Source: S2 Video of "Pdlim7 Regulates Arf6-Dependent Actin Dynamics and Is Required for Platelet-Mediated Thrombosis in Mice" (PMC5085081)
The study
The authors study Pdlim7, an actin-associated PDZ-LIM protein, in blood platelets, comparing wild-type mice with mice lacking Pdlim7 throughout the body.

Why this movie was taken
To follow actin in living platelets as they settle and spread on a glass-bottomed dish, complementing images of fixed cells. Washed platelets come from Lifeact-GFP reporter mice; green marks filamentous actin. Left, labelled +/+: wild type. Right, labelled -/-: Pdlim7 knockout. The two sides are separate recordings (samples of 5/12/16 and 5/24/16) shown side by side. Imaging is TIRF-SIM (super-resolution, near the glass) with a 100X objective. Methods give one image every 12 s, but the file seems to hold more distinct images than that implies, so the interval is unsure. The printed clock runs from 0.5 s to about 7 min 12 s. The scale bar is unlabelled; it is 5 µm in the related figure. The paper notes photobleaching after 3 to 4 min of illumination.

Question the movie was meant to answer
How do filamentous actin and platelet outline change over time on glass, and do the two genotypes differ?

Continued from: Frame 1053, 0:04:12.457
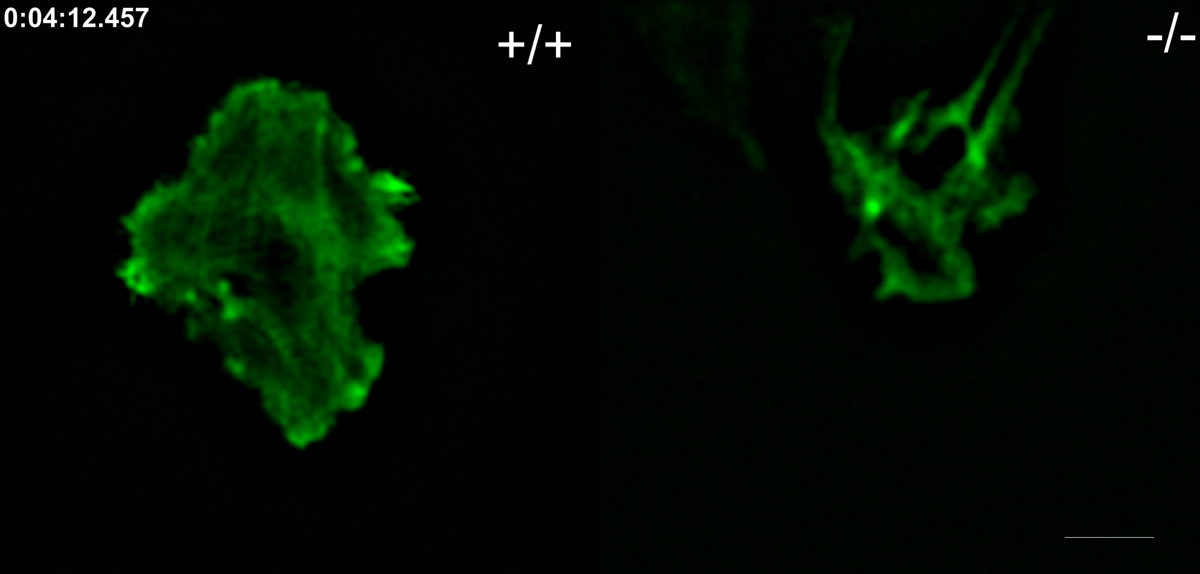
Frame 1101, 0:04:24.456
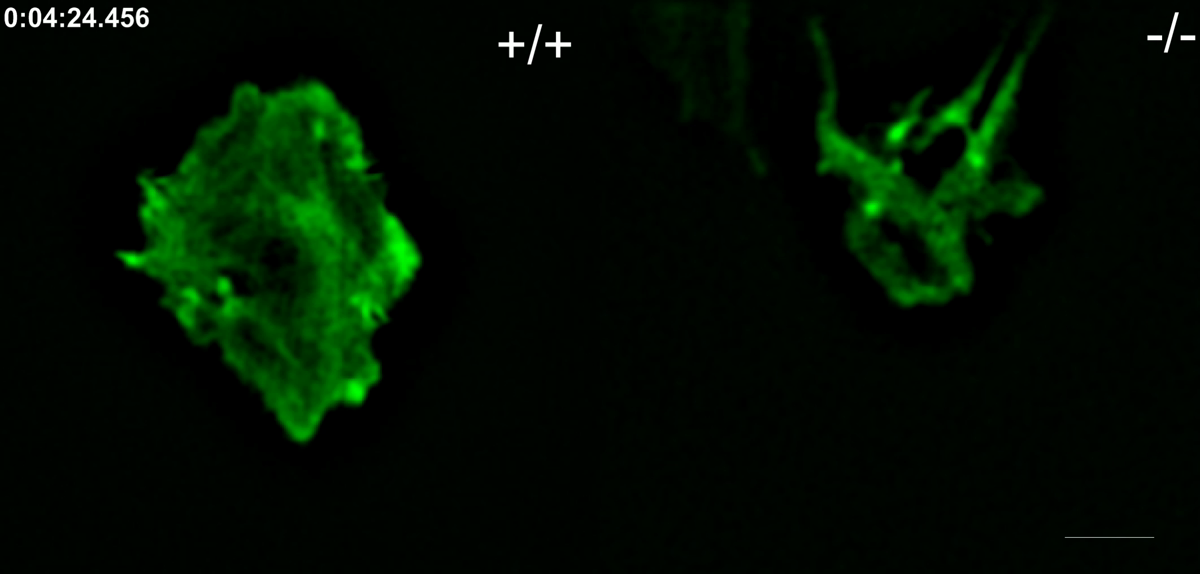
The wild-type platelet fills the clefts between its lobes and regains an angular, nearly continuous outline, so the cross shape at 252 s was as temporary as the polygon before it. The spiky tuft and blunt lobe on the flank are replaced by one dense F-actin wedge, probably as branched assembly fills the space between them, with a small spiky cluster where the cleft below has closed. The opposite flank goes the other way: its scalloped lamella now bears a sharp filopodium and a spiky tuft. Lamella also advances beyond the foci beside the centre, which hold their places, supporting anchorage. The F-actin-poor centre shrinks as filaments extend inward around it.

The knockout turns its concave lower edge into a rounded, F-actin-rimmed lobe around a narrower gap, which fits a small sheet growing there better than a margin merely strung between corners. Its left-body focus stays bright and in place, and the upper spikes and ring persist.

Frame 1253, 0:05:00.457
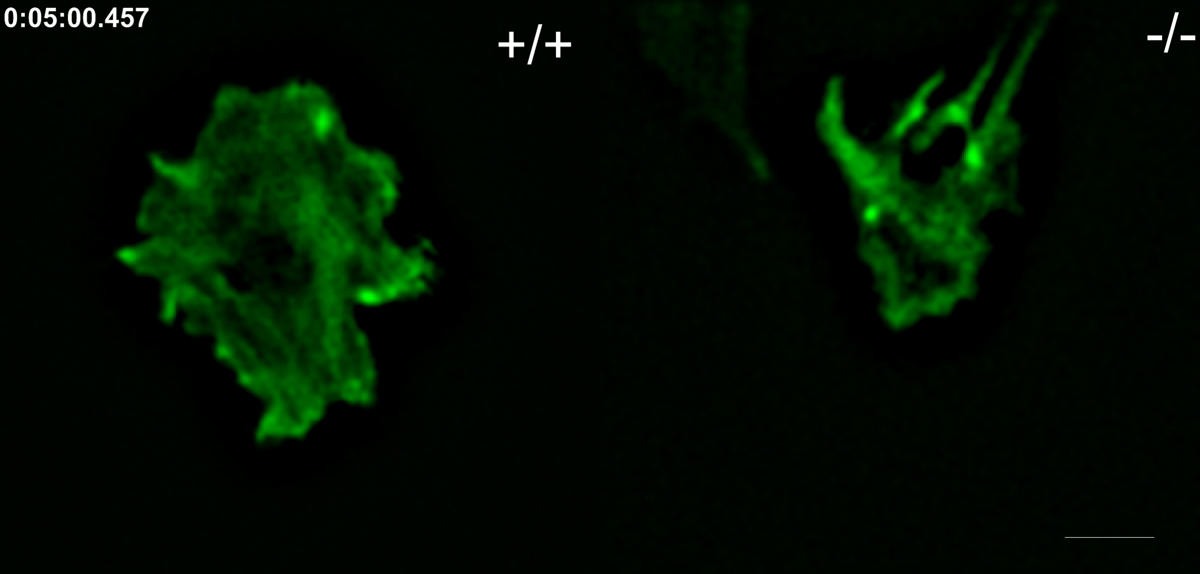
The wild-type platelet converts a filopodium-like bundle into a new sheet, while the dense wedge above it disperses. By 276 s a short, bright bundle forms on that flank below the former wedge. It extends beyond the margin by 288 s, and by 300 s carries a frayed lobe with one bright edge, as if branched assembly spread out from the bundle. Clefts reopen around it, so the angular outline was again temporary. A bright spike on the opposite shoulder is almost isolated by withdrawing sheet at 288 s, then rejoins a tapered lobe. The foci beside the centre largely fade after about 100 s in place, so their anchorage was temporary but far outlasted a typical nodule, while another focus brightens inside the upper lobe at 276 s and holds. Straight bundles become clearer between the bundle-bearing flank and the lower lobe, possibly under myosin tension.

The knockout's lower lobe narrows, then broadens into a squared, F-actin-rimmed edge, and its left spike shortens and thickens. This end of the cell has stayed covered since 228 s and keeps enlarging, so its sheet is small and gapped but lasting. The left-body focus, ring and upper spikes persist.

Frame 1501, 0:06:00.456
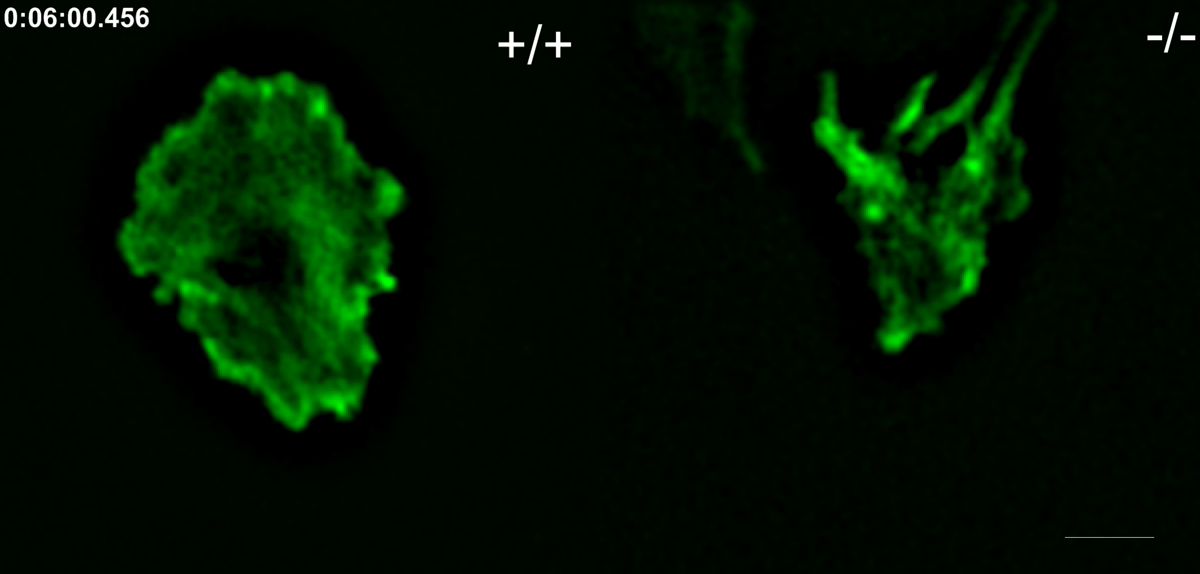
The wild-type platelet evens its lobes into a nearly continuous, oval spread body, probably as branched assembly fills the clefts while weakly anchored edge withdraws. The frayed flank lobe collapses by 312 s to a stub whose bright tip holds its place until 348 s, perhaps adhesion-anchored, then mostly merges into the margin. The opposite spike lengthens, then is absorbed by advancing lamella by 336 s, and a tuft above it is filled in too. By 360 s, fine knobs and small ruffles replace most long projections around an F-actin-rich rim. The sparse centre becomes sharply bounded again, so its earlier shrinkage was temporary, and the straight bundles below it grow less distinct.

The knockout stays angular and spiky but keeps its lower end covered by a rimmed, gapped sheet. That end's squared edge narrows to an actin-rich tip, a sideways spike appears from the left-body focus only at 336 s, and the left spike lengthens until 336 s, then shortens as its base thickens. The paired upper spikes persist, but the ring below them loosens. Its brightening at 360 s, shared by the neighbour, may be refocusing rather than new F-actin.

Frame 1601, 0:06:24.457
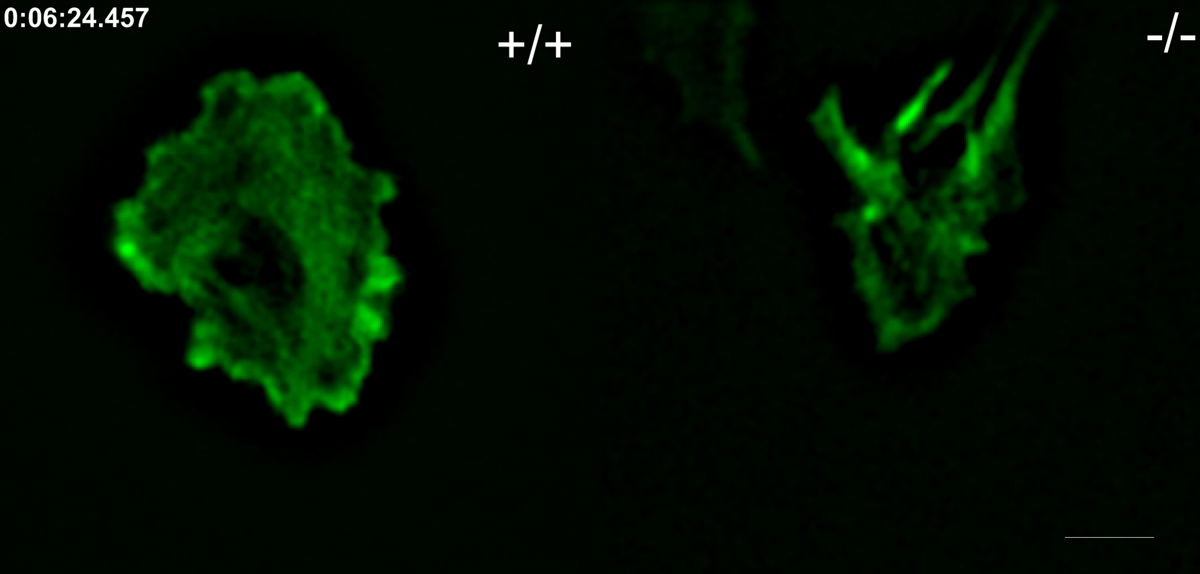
The wild-type platelet keeps its spread area and confines most remodelling to a narrow margin. Its lower lobes merge by 372 s into a smooth, dense F-actin crescent, probably a brief burst of branched assembly. By 384 s the crescent has split again into two prongs, as weakly held edge withdraws. On one flank a cleft deepens between a bright-rimmed lobe and an actin-rich knob, so the oval outline was also temporary. The opposite flank exchanges its upper bulge for thicker ruffles lower down. The sparse centre stays put, with curved bundles beside the new cleft that may carry tension.

The knockout remains angular. Its left spike thins to a bright-tipped filopodium, then becomes a short, flared projection, perhaps a little sheet. A shorter inner spike lengthens, while the lower tip becomes a thin F-actin rim around a sparse interior. The knockout and its neighbour both dim again, supporting refocusing as the cause of the 360 s brightening, although bleaching may contribute.

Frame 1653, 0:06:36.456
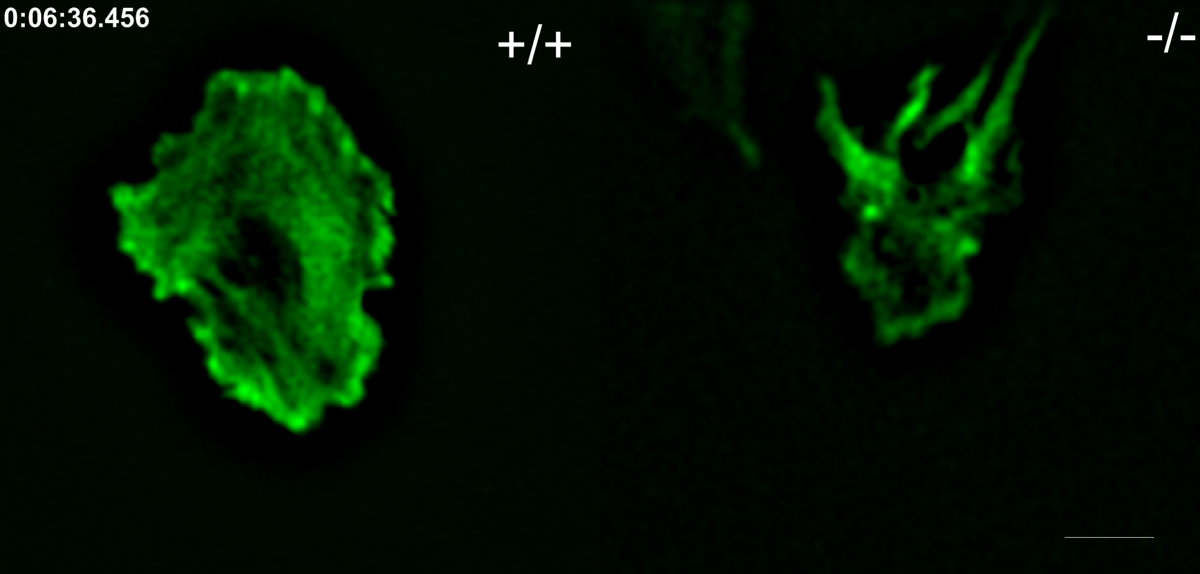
The wild-type platelet again fills concave margin with sheet while withdrawing edge elsewhere. Between the former actin-rich knob and the lower tip, lamella advances to form a nearly straight border, dense with F-actin and fringed by short spikes, probably through branched assembly with local bundling. The two lower prongs no longer stand apart as clearly. On the opposite flank, lamella fills in above while the thick ruffles below give way to a notch beside a small spike. Parallel bundles running from beside the sparse centre to the lower tip are sharper, consistent with filament alignment under myosin tension. The whole cell brightens, however, so better focus or closer contact with the glass could account for some of this.

The knockout converts its flared left projection back into a thin filopodium, and its inner spike becomes kinked. Its lower body rounds and ends in a short, squared F-actin rim, a modest sheet at most. The paired upper spikes persist, so its spiky framework still outlasts its edge.

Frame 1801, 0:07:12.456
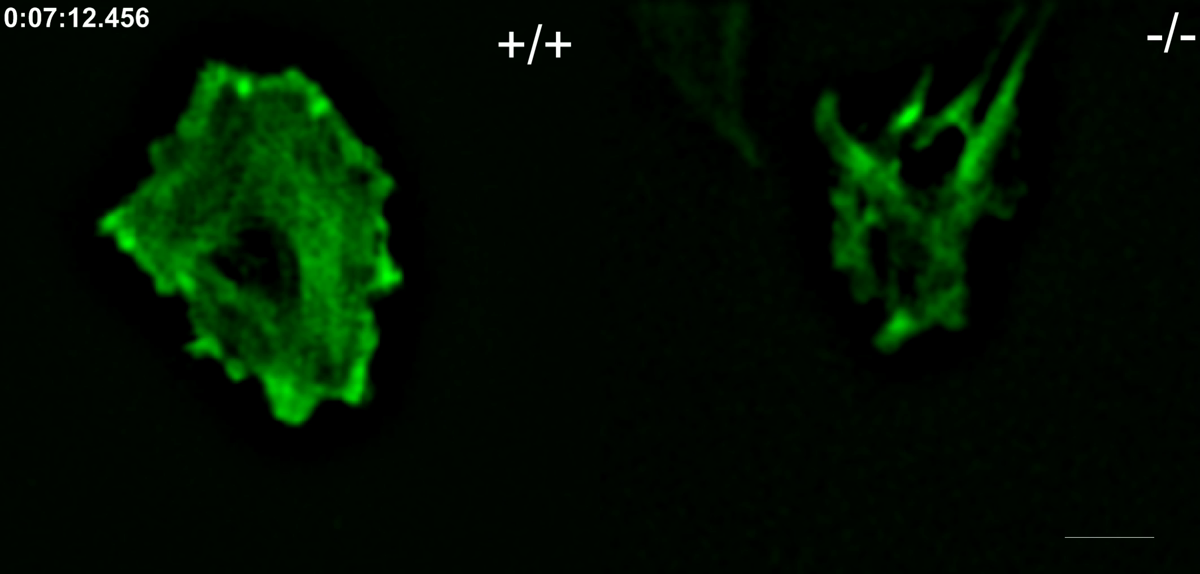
The wild-type platelet holds its spread area to the end while its edge keeps alternating between withdrawal and refilling. The straight lower border withdraws by 408 s, leaving a bright F-actin bar jutting sideways, perhaps a bundle held by an adhesion. By 420 s ruffled lamella has filled in around it, and the notch on the opposite flank has closed, probably through branched assembly. By 432 s the margin draws into pointed, actin-rich corners with hollowed edges between them, consistent with tension between anchored points. The sparse centre and the broad F-actin band beside it outlast these changes.

The knockout's lower body sends out a short oblique spike, becomes an F-actin-rimmed lobe by 420 s, then reorganises into strands with a bright tip while still covering nearly the same area. Its left-body focus disappears by 432 s after about three minutes in place, far longer than a typical actin nodule, while the paired upper spikes persist. It therefore builds filopodia and keeps a modest, gapped sheet, but ends at about half the wild-type footprint without a broad, evenly filled lamella. With one fully imaged cell per genotype and unknown landing times, this suggests, but cannot establish, a Pdlim7 role in forming broad, continuous lamella.

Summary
Activated platelets spread by assembling F-actin at the margin, while adhesion and probably myosin tension decide which protrusions are kept. Lifeact-GFP shows only the layer near the glass, and both cells were already attached at the start.

The wild-type platelet began with one long filopodium and stubby projections (0.5 s), built a fan-like lobe by 96 s and filled much of the space between protrusions by 216 s. Its footprint more than tripled and was over 90% complete by 252 s. Afterwards its margin kept alternating between sheets, probably Arp2/3-driven, and bundled spikes: cross-shaped at 252 s, angular at 264 s, nearly oval at 360 s. At 432 s it remained broad, with F-actin around a sparse centre.

The knockout started smaller and stayed narrower and spikier, but also grew more than threefold, levelling off later, after about 300 s. Its paired upper spikes and a ring around an F-actin-poor gap outlasted most edge changes, although the ring loosened at 360 s. From about 192 s on the left flank and 228 s at the lower end it kept a rimmed, gapped sheet whose outline changed but which was not lost.

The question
The movie answers partly. It shows how outline and F-actin change in these two platelets: one image per 12 s reveals rapid edge remodelling in both. The wild type ends broad and filled; the knockout covers about 40% of its area at the start and nearly half at the end, with spikes and gaps at 216, 300 and 432 s. Relative growth is similar, and each cell keeps roughly 90% or more of its footprint from one late image to the next, so the clearest difference is in size, shape and how evenly F-actin fills the cell, not in whether protrusions are kept.

It cannot establish a genotype difference: each genotype has one fully imaged cell, recorded on different dates, and landing times are unknown. The companion S1 recording of another pair shows a similar contrast, a round wild-type cell beside a smaller, spiked and gapped knockout, which makes the difference more credible. The knockout's upper spikes leave the field, and its brightness rises and falls with its neighbour's, so brightness does not report F-actin amount. Absolute sizes are unsafe with an unlabelled bar: 5 µm would make the wild type over 200 µm², improbably large for a platelet.

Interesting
1. The whole wild-type actin pattern, including its sparse centre and inner foci, slides toward the upper lobe, fastest at first and almost stopping by about 300 s. Stage drift is the likeliest cause, though the whole cell gliding is possible. Measured relative to this pattern, the cell spreads at its lower end as well as its upper lobe, so withdrawal of the tip opposite the lobe is not supported. Confidence is high for the shared slide and moderate for drift. Fiducial beads would test it.

2. Wild-type edges alternate between sheet and spike while the interior changes less. Branched assembly and bundling may compete, or weak adhesion may let sheet fall back. I am confident of the alternation, but not of its cause or period. Faster imaging with Arp2/3 inhibition, plus kymographs, could separate these.

3. The knockout keeps its paired spikes on one side while its sheet grows mainly at the opposite end, as does the knockout in S1. One left-body focus stays in place from 240 to 420 s, against a median nodule lifetime of about 22 s in other mouse platelets (PMC4458878), so a stable adhesion or bundle end is more likely than a nodule. Confidence in persistence is high, but in a Pdlim7 link low. Imaging vinculin or talin, photobleaching recovery of labelled actin, and many cells timed from landing would test it.

